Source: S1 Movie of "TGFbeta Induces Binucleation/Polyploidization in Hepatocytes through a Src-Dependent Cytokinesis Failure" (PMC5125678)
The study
The authors ask which soluble factors make hepatocytes become binucleated or polyploid, and by what cellular mechanism. They work with cultured mouse hepatocyte lines derived from fetal liver, and with young mice, and test the cytokine TGFbeta1 and inhibitors of its signalling.

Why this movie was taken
It is the untreated control, without TGFbeta1, for following single mononucleated hepatocytes over time; a separate movie shows treated cells. The line is most likely MMH/E14, named in the matching figure but not in the movie caption. Cells were seeded on collagen I coated glass-bottom dishes and, 48 h later, filmed at 37°C and 5% CO2. One panel, greyscale differential interference contrast, 40X objective, no fluorescent marker. Images were taken every 8 min for 24 h in the experiment; the clock printed in this clip runs from 0 to 264 min. Some file frames are repeats. No scale bar is given.

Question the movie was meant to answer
How does an untreated mononucleated hepatocyte behave during division, and what cell or cells, with how many nuclei, result?

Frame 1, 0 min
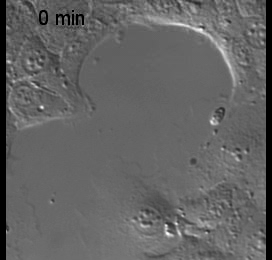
These immortalised mouse hepatocytes grow as an epithelial sheet on collagen I, gripping the matrix through integrins and one another through cadherin junctions. In a normal division, a hepatocyte duplicates its DNA and centrosomes, rounds up, separates its chromatids on a spindle, then cuts itself in two with an actomyosin ring, giving two mononucleated daughters. In liver, some hepatocytes instead fail cytokinesis and become binucleated, often tetraploid (two diploid nuclei); other work also describes endoreplication and cell fusion as routes to polyploidy. This untreated control shows what the line does without added TGFbeta1.

At the start, the cells border an open patch of substrate. Neighbours along its upper side end in smooth, inward-curving margins, possibly held taut by cortical actomyosin, whereas the cell at the lower edge is flattened and appears to spread a very thin lamella into the space, its limits hard to trace. That cell, probably the one to follow, shows a single round nucleus with several prominent nucleoli and a visible nuclear outline. Nucleoli disassemble during prophase, so it is most likely in interphase, as its flatness also suggests. DIC reports optical-path gradients, not DNA content, so nuclei can be counted but ploidy cannot be read.

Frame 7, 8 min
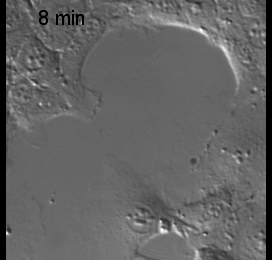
The hepatocytes are remodelling their free edges while the cell being followed stays in interphase: its single nucleus keeps its outline and prominent nucleoli, and the cell remains flat, with no mitotic rounding.

The clearest change is just below that nucleus, where a smooth, arched gap has opened between this cell and its neighbours within 8 min. A thin lamella or a weak cell contact has probably withdrawn there. An arch anchored at its ends is what contractile actomyosin produces when it pulls a free edge taut between remaining adhesions, although neither actin nor adhesions are labelled here.

Across the open patch, a cell on the left has pushed out a small, thin flap, probably by Arp2/3-driven actin assembly, while the edge of the cell beneath it has drawn into a deeper curve. Protrusion and retraction thus occur side by side, as expected of motile epithelial cells at a free margin. This local retraction alone is not evidence of mitotic entry.

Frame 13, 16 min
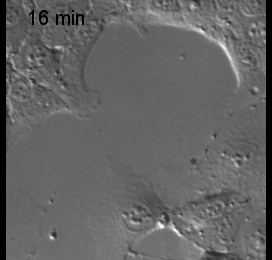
The followed hepatocyte is still in interphase, its single nucleus outlined and its nucleoli distinct, and it is edging into the open patch: since 0 min the nucleus has moved about a quarter of its width toward the bare substrate, steadily away from the contact with its right-hand neighbour, while a substrate speck stayed put. The cell and that neighbour keep pulling on their shared contact. The gap beneath them has widened at its base and changed from a rounded arch to a tent, whose straighter sides meet at the granular contact. This supports the earlier idea of taut edges held between adhesions: the contact is probably a cadherin-based anchor where actomyosin tension from both cells converges.

In the neighbour, the straight ridges running from that contact have largely disappeared and a new ridge borders its nucleus, so its cortex or actin bundles have probably rearranged, although a small focus shift could contribute.

Around the open patch, the left-hand flap has become thinner and less distinct, while a small spike now projects from the upper margin. Such short-lived protrusions suggest edge exploration rather than steady closure of the space.

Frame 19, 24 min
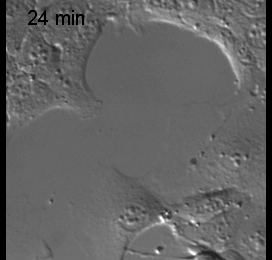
The followed hepatocyte remains in interphase, its single nucleus still showing an outline and several nucleoli, while its lower edge keeps withdrawing. The gap beneath it has grown from a tent back into a broad dome, with its left side now steeper, so the straight, taut shape noted at 16 min was transient. The granular contact with the neighbour still holds, which fits a persistent anchor between two contracting edges. A fine line crosses the enlarged gap and could be a retraction fibre or the margin of a thin lamella. At its lower right the bordering cell edge stands out in stronger relief, probably because cytoplasm is thickening as the cell pulls back.

The upper margin of the open patch now bears several small projections, and a faint line toward the right suggests that a cell there is spreading a very thin lamella. The sheet is therefore still rearranging at its edges, with no rounding or other sign of mitosis in the followed cell.

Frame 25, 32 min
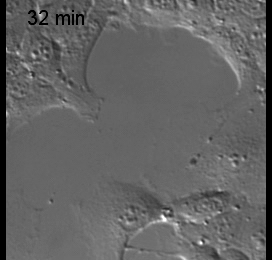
The hepatocytes bordering the open patch have shifted toward protrusion: the small projections on the upper margin have given way to a broader, uneven front that has advanced slightly, and the left-hand flap has lengthened along the edge. Arp2/3-driven actin assembly is the likely engine. By contrast, the thin upper edge above the followed nucleus has pulled back toward it, so these cells are not all closing the space together.

The followed cell has stopped advancing: its nucleus, which had moved well over a third of its width toward the patch by 24 min, has barely shifted since. It still shows one nucleus with distinct nucleoli. Part of its nuclear outline is fainter, but with nucleoli intact and no rounding, a focus or thickness change is likelier than envelope breakdown. The stall, together with the withdrawing edge, could mean that adhesions are weakening, but is not by itself a sign of mitosis.

Its right-hand neighbour has become more compact around its granular oval nucleus, while their shared contact holds. This could be cortical contraction or an early approach to mitosis; chromosome condensation cannot be established here. Because this neighbour could equally be the cell that divides, my choice of cell to follow remains provisional.

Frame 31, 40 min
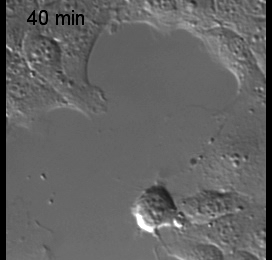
The followed hepatocyte has abruptly given up its spread shape: within 8 min it has drawn its broad, thin cytoplasm into a compact, thick body, so steep that its edges now give strong DIC relief. Rapid rounding requires release of integrin adhesions and RhoA-driven contraction of the actomyosin cortex. Fine strands radiating from its margin are probably retraction fibres, and the bare substrate to its left shows how far its lamella had reached.

This could be mitotic rounding, which makes room for a spindle, but sudden detachment under the tension seen earlier would look similar. A rounded, granular nuclear region is still discernible inside, with no resolvable chromosomes or metaphase plate, so envelope breakdown is not established. The cell keeps its contact with the right-hand neighbour and a thin tether below. That neighbour remains flat, making the followed cell the stronger candidate to divide.

Across the patch, the left-hand flap has thickened into a lobed protrusion, and the upper-right margin has advanced as a ruffled front.

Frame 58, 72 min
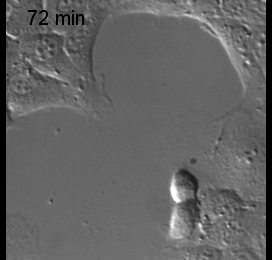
The followed hepatocyte has gone through mitosis and cleaved in two, so the rounding at 40 min was mitotic rather than simple detachment. By 48 min it had become a smooth oval drawn up against its right-hand neighbour, and it kept that shape at 56 min, while a spindle was presumably aligning or beginning to separate chromosomes that DIC does not resolve here. By 64 min a deep furrow crossed its long axis, so furrowing began between 56 and 64 min, with anaphase onset somewhat earlier.

RhoA activated at the spindle midzone normally builds the actomyosin ring that cuts this furrow. The cleft was deeper on the free side at 64 min; by 72 min it notches both sides and a sharp line runs across the whole body between them. Ingression was therefore probably uneven, perhaps resisted by the neighbour contact. The two lobes are similar in size, and the lower one has softer relief, suggesting it is already respreading. Abscission is not shown, and neither daughter nucleus is visible yet, so furrow regression remains possible.

Around the patch, the earlier protrusions have largely withdrawn, leaving a smoother arched margin.

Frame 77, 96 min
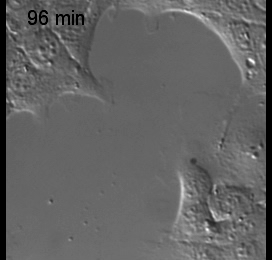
The two halves of the divided hepatocyte are leaving mitosis and gripping the collagen again, one ahead of the other. By 80 min the lower half had sent a thin, fan-shaped lamella into the open space, while the upper half stayed thick behind a sharp, straight boundary; by 88 min the upper half had flattened too. Falling Cdk1 activity normally allows integrin adhesions to rebuild and Rac-driven actin assembly to replace the stiff mitotic cortex.

By 96 min the cleft on the free side has smoothed into one concave edge spanning both halves, and the boundary between them is barely traceable. Flattened daughters can form a cadherin contact with an actin cable running across it, which would look like this, but furrow regression into one binucleated cell would too. Granules are visible, but I cannot securely outline the new nuclei, so the outcome stays open.

The right-hand neighbour still has its outlined nucleus, now beside a sharper, angular margin, so it has not entered mitosis.

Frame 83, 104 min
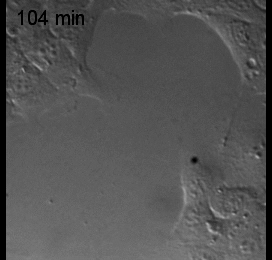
The divided hepatocyte's two halves are still flattening and regaining hold of the collagen. Their shared free edge has changed from a smooth arc into a shallow angle: its upper and middle parts have drawn in slightly toward the cytoplasm, while its lower end holds its place on the substrate. The point of the angle lies level with the cleft seen at 72–80 min, so tension may converge where the daughters meet. I cannot trace a boundary inward from that point or outline two nuclei, so furrow regression is still not excluded.

The dark upper stretch of the border with the right-hand neighbour has faded, and the neighbour's angular corner now looks rounded. Respreading may be levelling the height step between these cells, although contrast fell across the whole field. The neighbour's nucleus remains outlined, consistent with interphase.

Across the patch, the left-hand cells have replaced part of their smooth arches with fine, irregular margins farther out, probably thin actin-driven lamellae, while the small flap on the upper margin has disappeared. Edge exploration has thus resumed locally.

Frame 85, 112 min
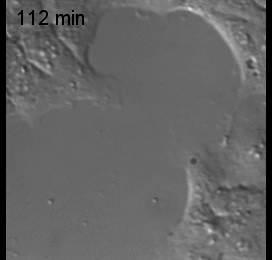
The divided hepatocyte's two halves are pulling their shared free edge inward while staying spread. The shallow angle seen at 104 min, which lay level with the earlier cleft, has become a smooth concave arc set slightly closer to the granular cytoplasm, with thinner cytoplasm still extending from its lower end. The edge therefore no longer marks where the daughters may meet: a contractile actomyosin cable, spanning either two joined daughters or one cell, could produce the arc. I still cannot trace a dividing boundary or outline two nuclei, so the outcome stays open.

Across the patch, a left-hand cell has extended a thin, uneven lamella farther into the open space, supporting renewed exploration, probably by branched actin assembly. Along the upper margin, two arches now meet at a clearer cusp, probably an anchored point between taut edges.

The right-hand neighbour's nuclear outline is less distinct, but focus has shifted, so this is not evidence of envelope breakdown; the cell remains flat.

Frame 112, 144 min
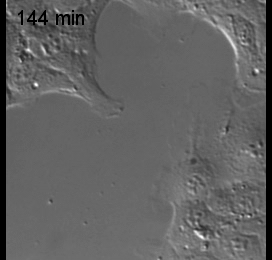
The divided hepatocyte's two halves are returning to flat interphase shape, and the evidence now favours two daughters, each with one nucleus. In the upper half, a rounded region with clustered nucleolus-like bodies has emerged by 128 min and persists; a second granular region, probably the sister nucleus, lies beneath it but is less clearly outlined. Nucleoli reassemble as rRNA synthesis resumes after mitosis, so their return fits mitotic exit, although sharper focus also helps.

A thin lamella began to slip past the taut arc at about 120 min, stood clear of it at 128 min and had replaced it by 136 min, probably as Rac-driven actin assembly overcame edge contraction. A faint line between the two nuclear regions, level with the earlier cleft, is visible from 136 min. By 144 min a short concave edge had formed beside the lower half only, starting near that line. Such independent edge behaviour suggests separate cells, but a complete boundary and abscission remain unproven.

Across the patch, the left-hand cells have gathered their lamella into a narrow, ruffle-tipped protrusion between contracting arcs, while the upper cusp has spread into a thin sheet.

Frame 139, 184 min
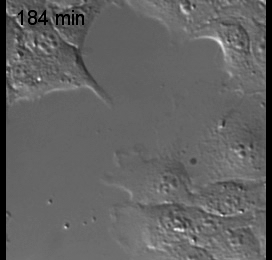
The divided hepatocyte has become two mononucleated daughters, which makes the furrow regression I left open at 96 min very unlikely. A seam first appears at the free edge between the nuclear regions at about 160 min. By 168 min it is a continuous boundary, running on beneath the right-hand neighbour, with one nucleolus-bearing nucleus on each side. The daughters are probably building a cadherin contact there; a thin midbody bridge could persist undetected, so final abscission is unproven.

Both daughters are also spreading into the open patch. The lower one's concave edge dissolves into a lamella from 152 min, and the upper one's lamella grows broad and lobed by 184 min; both nuclei shift the same way, by most of a nuclear width since 144 min, as the cell bodies follow. Branched actin assembly coupled to new integrin adhesions would drive this. The neighbour remains in interphase, its oval nucleus now wedged toward the daughters.

Across the patch, the ruffled protrusion on the left has narrowed into a taut spike, suggesting contraction against a remaining adhesion. On the upper right, by contrast, the cells are closing in: from about 160 min their front, two arcs meeting at a cusp, moves into the space by about a nuclear width.

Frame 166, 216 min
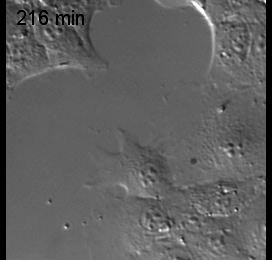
The two daughters are migrating into the open patch as separate mononucleated cells, each carrying its nucleus forward. Both nuclei have shifted toward the patch relative to fixed specks on the substrate and lie slightly farther apart; the lower one now has a clear outline with nucleoli inside, as expected in interphase. The lower daughter's lamella has spread thinly ahead, while the upper daughter's lobed front has narrowed into pointed extensions between concave edges, probably as contraction follows protrusion. Only a short stretch of their boundary remains distinct, probably because the flattened cells now overlap or match in height; with one nucleus on each side, this does not suggest fusion. Nearby nuclei shift the same way, so movement is partly collective.

Across the patch, the taut spike shortens and by 208 min has given way to a blunt, thin tab, consistent with loss of its distal adhesion. On the upper right, a brief protrusion at 192 min gives way to two arches that merge by 208 min into one taut arc, supporting the idea that an anchored cusp held them apart.

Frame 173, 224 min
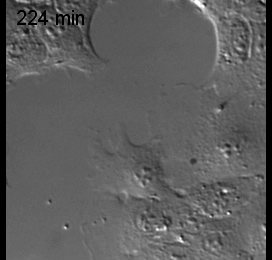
The two daughters remain separate mononucleated cells and keep moving into the open patch. Their nuclei have advanced by similar small amounts, while the right-hand neighbour's nucleus and the one below it have moved less, so the daughters are now outpacing the cells beside them. The upper daughter's pointed front has given way to a rounded concave edge, and the deep notch where its front meets the lower daughter's has largely filled. Thin lamella, probably built by branched actin assembly, is the likely filling.

The lower daughter's lamella now shows a fine margin. Two small specks there have moved back toward its cell body while others farther out stayed put, so the lamella may have caught them and be carrying them on rearward-flowing actin. A thickened ridge at the junction of the upper daughter and right-hand neighbour may mark tension or piled-up cytoplasm.

Across the patch, the blunt tab has thinned and the adjoining lower-left arc has broken into small protrusions, while the upper-right taut edge has retracted slightly, with a thin, scalloped margin below it.

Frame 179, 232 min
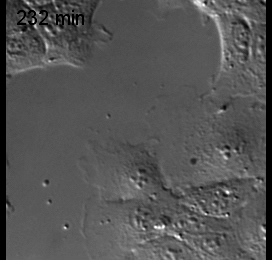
The two daughters are still separate mononucleated cells, and both are spreading farther into the open patch. The upper daughter has replaced its taut concave edge with an irregular thin margin and pushed lamella out to the left, as if actin-driven protrusion has overtaken contraction there. Its nucleus follows slightly. The thickened ridge between the daughters has become a finer, straighter line running to near the free edge, which fits a maintained cell contact and argues further against re-fusion, though sharper focus may help.

In the lower daughter's lamella, the two specks have moved farther toward the cell body while those on bare substrate stayed put, strengthening the case for rearward actin flow.

Across the patch, a left-hand cell has broken its smooth arc with a ruffled lobe, while the arc below has lost its small protrusions and drawn taut. The upper-right edge has retracted slightly more. Protrusion and contraction thus keep switching places along the same margins.

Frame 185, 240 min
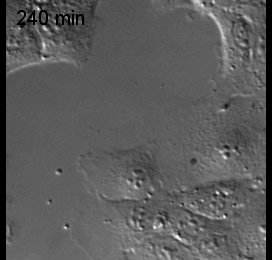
The two daughters remain separate mononucleated cells, each with clustered nucleoli, but the edges of the upper one have shifted from spreading toward contraction. Its irregular upper margin has drawn back, while its left-hand edge now curves as a raised rim into the line separating it from its sister. Actomyosin tension along that edge would explain this, though a focus change may sharpen it. The lower daughter does the opposite: its faint lamella has advanced beneath that rim. Both nuclei nevertheless move toward the patch by the same small amount, so migration itself has not stopped.

The ridge beside the flat cell to the upper daughter's right has largely faded, so the cells there may now match in height or overlap.

The two specks in the lower daughter's lamella have almost stopped moving rearward, while the older specks on bare substrate again stay put. A larger particle that first appeared on the bare patch at 232 min has moved on, so it is probably loose and says nothing about the cells.

Across the patch, the left-hand ruffled lobe has retracted into a nearly straight edge and the upper margin's thin projection into a smooth arc, so contraction now dominates there.

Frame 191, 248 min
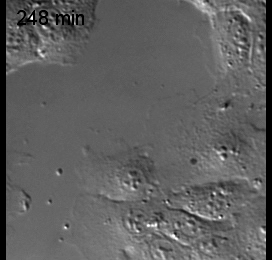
The two daughters remain separate mononucleated cells and are both spreading again, so the upper daughter's contraction at 240 min was brief. Its raised left-hand rim has flattened into a faint, thin margin, as expected if actomyosin tension relaxed and actin-driven protrusion resumed, though a focus change may exaggerate the fading. Both nuclei, with nucleoli still distinct, have shifted slightly farther toward the patch. The sister boundary now continues as a fine line to the free edge, where the lower daughter's lamella forms a visible corner. The two specks in that lamella barely moved, so this interval adds no support for rearward flow.

The right-hand neighbour has sharpened its lower border into a ridge ending in a pointed tip near the daughters, probably a tensed contact; it stays flat, without mitotic rounding.

Across the patch, the upper-right taut rim has lost its relief and a thin, irregular sheet extends beyond it, while a ruffled lobe, probably from another cell, has entered from the left. Protrusion has regained the upper hand.

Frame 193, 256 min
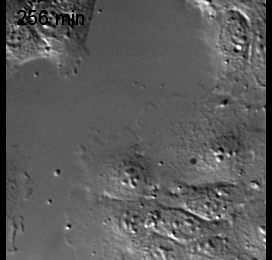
The two daughters remain separate mononucleated cells, each in interphase with clear nucleoli, and both nuclei edge slightly farther toward the patch. Their boundary persists near the cell bodies as a short ridge, but its fine extension and the lamellar corner at the free edge are no longer distinct, probably because the thin fronts overlap or have flattened there. With one nucleus on each side, this gives no reason to suspect re-fusion.

The right-hand neighbour's lower ridge now reaches farther between the upper and lower daughters, while its upper border has become a thinner line, so this cell seems to be wedging in along the contact as tension shifts. The flat cell above it has pushed its faint lamella leftward.

Across the patch, an upper-left cell has extended a ruffle-tipped lobe, leaving a tighter arc beside it, as when protrusion and contraction share one edge. The left-hand lobe has given way to scattered fine ridges, probably ruffles on a thin sheet.

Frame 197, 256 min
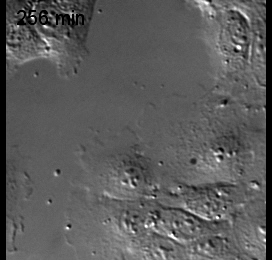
The two daughters have not moved or changed here, because the clock still reads 256 min and this is the same exposure repeated. No biological time has passed, so the stillness of their lamellae, nuclei and shared contact does not mean that migration has paused or that the edges have stabilised.

The answer for this untreated cell therefore stands as before: one mononucleated hepatocyte rounded, cleaved and respread as two cells, each with one nucleus bearing nucleoli. Final abscission remains unproven, since DIC could miss a thin midbody bridge, and ploidy cannot be read.

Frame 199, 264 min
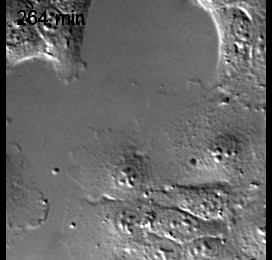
The two daughters end the clip as separate, mononucleated interphase cells, still migrating into the open patch. Both nuclei, with nucleoli clear, have edged forward by similar amounts, the upper one behind a faint lamella. A speck that had rested on bare substrate has been drawn toward the lower daughter as its lamella reached it, while another, met by the cell on the left, has shifted the opposite way, toward that cell. Each is carried toward the cell that touches it, as expected if rearward-flowing actin grips it. The sisters' boundary reaches farther toward the free edge again, ending in a small curl, so its loss at 256 min was not re-fusion. The right-hand neighbour's upper border has thickened, probably as tension or cell height changes where it wedges in.

Across the patch, the upper-right cell has retracted its thin sheet into a smooth, taut arc, as actomyosin contraction would do, while a left-hand cell has gathered its scattered ruffles into a rounded, advancing lobe, probably driven by branched actin assembly.

For this untreated cell, then, one mononucleated hepatocyte yielded two daughters, each with one nucleus, and no binucleated cell formed. Final abscission and ploidy remain unproven, and one division cannot give a frequency.

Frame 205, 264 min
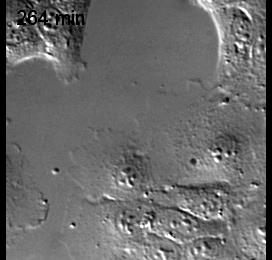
The two daughters, their neighbours and the cells across the patch show no change, because the clock still reads 264 min and this is the last exposure repeated. Their unmoving nuclei, lamellae and shared boundary therefore do not mean that migration has stopped or that the contact has matured.

The clip ends with both daughters in interphase, each with a single nucleus containing nucleoli. They have been separated by a visible boundary, on and off, for roughly 100 min since it first became continuous at 168 min. That persistence supports completed cleavage in this untreated cell, although a late fusion or a hidden midbody bridge after the clip cannot be excluded.

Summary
These immortalised hepatocytes grow as a motile epithelial sheet, and one of them divides at an open patch of collagen. From 0 to 32 min it stays flat, with a single nucleus and clear nucleoli, while its lower edge retracts; its nucleus creeps toward the patch until 24 min, then stalls. By 40 min it has rounded abruptly, as when adhesions release and the actomyosin cortex contracts, yet it keeps a contact with its right-hand neighbour. A furrow appears by 64 min and separates two similar lobes by 72 min, presumably through a RhoA-driven contractile ring. The halves respread unequally from 80 min. Between 96 and 120 min they share one edge and could be mistaken for a single cell. Nucleoli return by about 128–144 min, and a boundary with one daughter nucleus on each side is continuous at 168 min. Both daughters migrate into the patch until 264 min, probably by actin-driven protrusion, their nuclei advancing by about two nuclear widths after 160 min. Around the patch, margins switch repeatedly between thin protrusions and taut, contractile arcs; the upper-right front draws back until about 144 min, advances by more than a nuclear width by 192 min, then retracts until 240 min.

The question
In this movie, an untreated mononucleated hepatocyte rounds, cleaves and gives two daughters, each apparently mononucleated. The answer is fairly clear for this one division. The key frames are 0 min (one nucleus), 40 min (rounding), 64–72 min (furrow), 136–168 min (reformed nuclei and boundary) and 240–264 min (separate daughters). The companion treated movie shows what failure looks like: that cell furrows too, but its lobes merge again within about 30 min, and two nuclei then sit side by side in one cell to the end. Nothing like that happens here.

The movie answers less clearly whether abscission was completed, because DIC could miss a midbody bridge. The lower daughter's right-hand limit is also hard to trace: another nucleus lies beside its own. That nucleus can be followed back to at least 160 min as a separate body and moves only about half as far, so it most likely belongs to a neighbouring cell. Ploidy, the frequency of failure and the effect of TGFbeta1 cannot be judged from this one untreated division.

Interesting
1. The sister boundary is still visible at 88 min, is barely or not traceable from 96 to 128 min, returns as a faint line at 136–144 min and is continuous at 168 min. Sister junctions may mature slowly, or flat cells may simply hide their border; focus and lighting also changed at 104–112 min. I am confident of the delay in visibility, not its cause. Membrane, E-cadherin and midbody markers, with photoactivated GFP to test cytoplasmic continuity, would separate these.

2. The furrow cut deeper on the free side at 64 min, while the opposite side touched a neighbour. Adhesion may resist ingression and so influence cytokinesis failure. Confidence is low, from one cell, and the treated cell in the companion movie failed with no clear neighbour touching it, so contact is not required for failure. Imaging myosin II and cadherin in isolated and contacting cells, or ablating the contact, would test it.

3. After division the daughters move into the patch faster than the neighbours beside them, while the right-hand neighbour wedges towards their interface. Division may loosen local contacts and help the sheet rearrange. However, the mother's nucleus was already moving the same way, at a similar pace, before it rounded, so the division need not be the cause: it may have interrupted a migration that the daughters resumed. Comparing edge movement with and without mitotic arrest, with traction-force imaging, would test it.

